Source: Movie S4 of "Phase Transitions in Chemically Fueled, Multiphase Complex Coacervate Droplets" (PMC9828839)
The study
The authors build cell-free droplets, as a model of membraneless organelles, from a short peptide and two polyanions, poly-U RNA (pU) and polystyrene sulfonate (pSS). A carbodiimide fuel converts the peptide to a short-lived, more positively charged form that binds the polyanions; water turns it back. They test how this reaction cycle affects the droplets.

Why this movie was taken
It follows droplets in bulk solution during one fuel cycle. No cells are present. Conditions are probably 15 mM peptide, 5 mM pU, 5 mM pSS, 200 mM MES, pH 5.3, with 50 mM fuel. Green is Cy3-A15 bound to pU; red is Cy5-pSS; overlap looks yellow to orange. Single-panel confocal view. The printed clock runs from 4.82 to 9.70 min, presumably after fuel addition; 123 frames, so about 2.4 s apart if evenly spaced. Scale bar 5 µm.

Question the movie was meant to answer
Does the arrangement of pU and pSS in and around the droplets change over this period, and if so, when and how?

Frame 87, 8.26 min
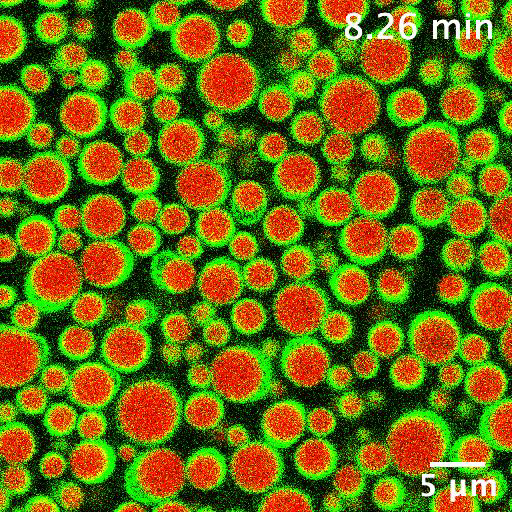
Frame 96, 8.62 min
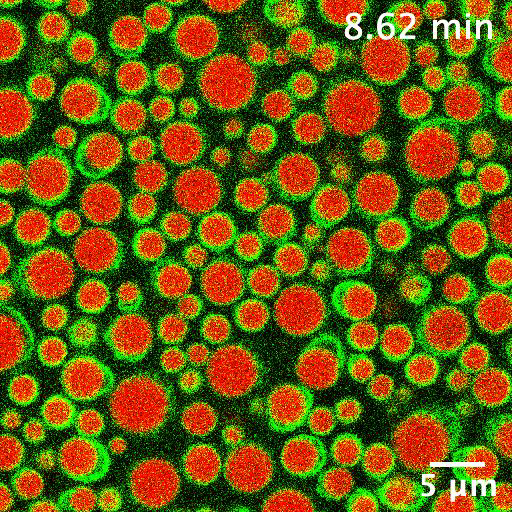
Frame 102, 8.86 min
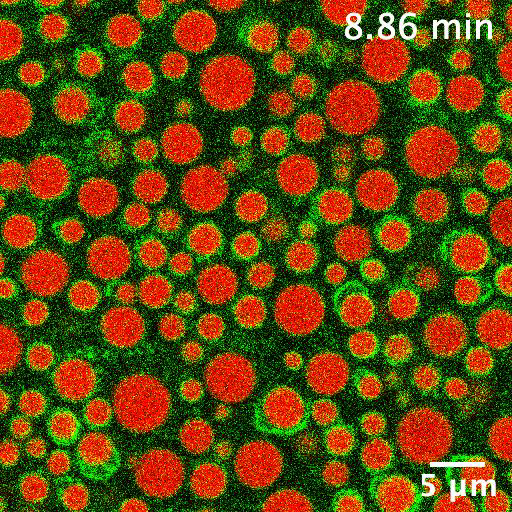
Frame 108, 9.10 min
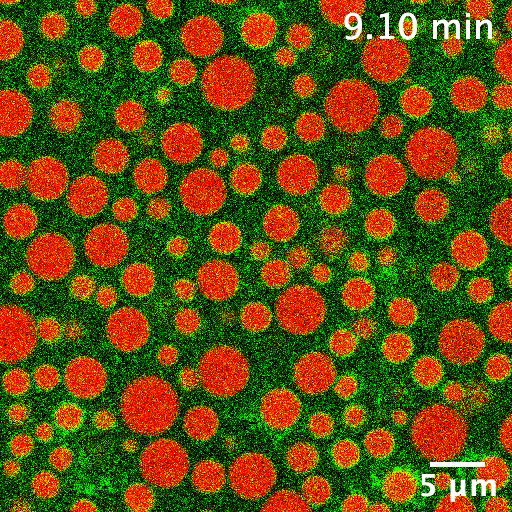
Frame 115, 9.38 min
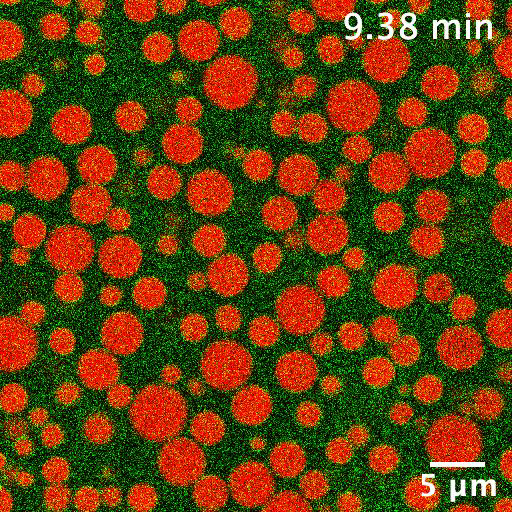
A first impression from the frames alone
Large droplets lose their pU shell before small ones. Seen: by 9.10 min about 95% of droplets with large cores are bare, against roughly a third or fewer of the smaller ones. Known: a shell dissolving from its surface should disappear sooner on small droplets if relative thickness is equal, and peptide-pU droplets alone decayed at a time independent of volume (PMC9400878). Inference: large droplets may have relatively thinner shells after fusion, a different pU:pSS ratio, or a large pSS core that draws activated peptide out of its shell. The last would be a size-dependent competition between nested phases.

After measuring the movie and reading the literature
Large droplets lose their RNA shell first
In one movie of two-layer droplets running out of fuel, the biggest lost their outer RNA layer roughly 10 seconds or more before smaller neighbours, but in a second, confined setting the one large droplet kept its layer longest, so size alone does not set the order.

The droplets have a pSS core inside a shell of pU RNA, both held by a peptide that fuel activates and water deactivates. As fuel runs down the shell is lost. The first reader noted that large droplets become bare first. That holds in this movie, but not in the only other movie where it could be tested.

At 8.14 min rims are as bright on large cores as on small ones. By 9.10 min 92% of 24 cores of 3.5 µm or more are bare, against 26% of 47 medium and 14% of 29 small ones. Small neighbours outshine the adjacent large droplet in 22 of 23 comparisons at frame 105. In 33 tracks half-loss comes at 8.62 min for large cores and 8.70-8.78 for medium ones; only two tracks are below 2.2 µm, so the lag for the smallest is not known.

Blur gives at most a 1.5-fold difference and the early order is opposite. The green channel drops out and returns brighter at frames 103-104, after the trend has begun. Shell green per core perimeter does not vary with diameter, and diameter stays predictive when it is controlled; yet within large cores thicker shells last longer. Both size and shell amount matter.

In the microfluidic movie s012 the single large droplet keeps a thick crescent to about 15 min, while most small droplets turn mainly red by 7.8-9.6 min. One large droplet with a far thicker shell is not a refutation at equal shell amount, but it rules out "large first" as a general rule.

What is seen is order, and that large shells swell and dim first, matching the swelling the authors ascribe to deactivation. The cause is untested. The leading idea, at about one in three, is that a large core deactivates peptide by volume but is fed through its surface. The same laboratory proposed this for single-phase droplets. Shell amount with fusion history, and detachment or a wetting change, are nearly as likely. Simple dissolution and curvature predict the opposite order in the main movie.

The source paper shows the order in Fig 2g, probably from this movie, without comment in the passages read. All four main figures were viewed. What is new is a measured size order of outer-shell loss in one movie: a modest extension of known size control. A 3D series with shell and core volumes, against a passive control with peptide 1 thinned by dilution, would decide.

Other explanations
1. Shell amount and fusion history (25%): droplets with more pU per core keep it longer. For: thicker shells last longer within large cores (rho 0.46-0.66); large s012 droplet with thick shell lasts longest. Against as the sole cause: in-plane shell per perimeter does not vary with diameter and size remains predictive. But 3D shell volume, early saturation and fusion counts are uncontrolled, and equal thickness still means less pU per core volume on large cores.
2. Detachment or wetting change (25%): swollen pU slides off large cores and leaves the imaged plane. For: crescents and fragments, the paper's detachment description, and its passive diagram where pU no longer surrounds pSS below 2.2 mM peptide. Against: whole rims of large cores dim and widen, and some crescents are the last survivors. One plane cannot exclude it.
3. Optical blur, focal height or caps as the whole cause (5%). Against: early order opposite, model too weak, sharp droplets agree.
4. Simple diffusion-limited dissolution or Gibbs-Thomson (under 5% for the main movie): both predict small first (established physics). The s012 order is compatible with them.
5. Gain change or bleaching (<2%): cannot sort droplets by size within one frame; trend precedes frame 103.
Remainder: unknown or mixed.

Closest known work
Nearest: PMC11865504 (opened): related peptide/pSS active droplets under continuous fuel; surface influx against volume deactivation, so large droplets shrink and small ones grow. Same proposed balance; single-phase, whole-droplet size.
PMC10582082 (opened): large active pSS droplets hollow out from the core above about 3.3 µm radius, "a larger droplet would have a steeper gradient and thus dissolve sooner". Same size-dependent depletion; the core fails there, the outer shell here.
PMC9400878 (opened): droplets of this kind decay simultaneously whatever their volume; single-phase.
PMC9828839 (source, opened): shell loss, size not discussed in passages read.
PMC8241490: title and abstract opening only, not opened.
Left as new: the size order of outer-shell loss, measured in one movie.

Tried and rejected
Blur and focal height: too small, early order opposite. Gain change at frames 103-104: real, but later than the onset. Local position: paired neighbours keep the effect. In-plane shell amount: matters, does not replace size. Generality: tested in s012, came out against. Volume or square law: powers 2-3 fit only slightly better at frames 98-105 and not at 110, so no scaling is claimed. Small-droplet tracking mostly failed. Sixth movie refused. Five searches found no size-ordered loss of an outer phase.

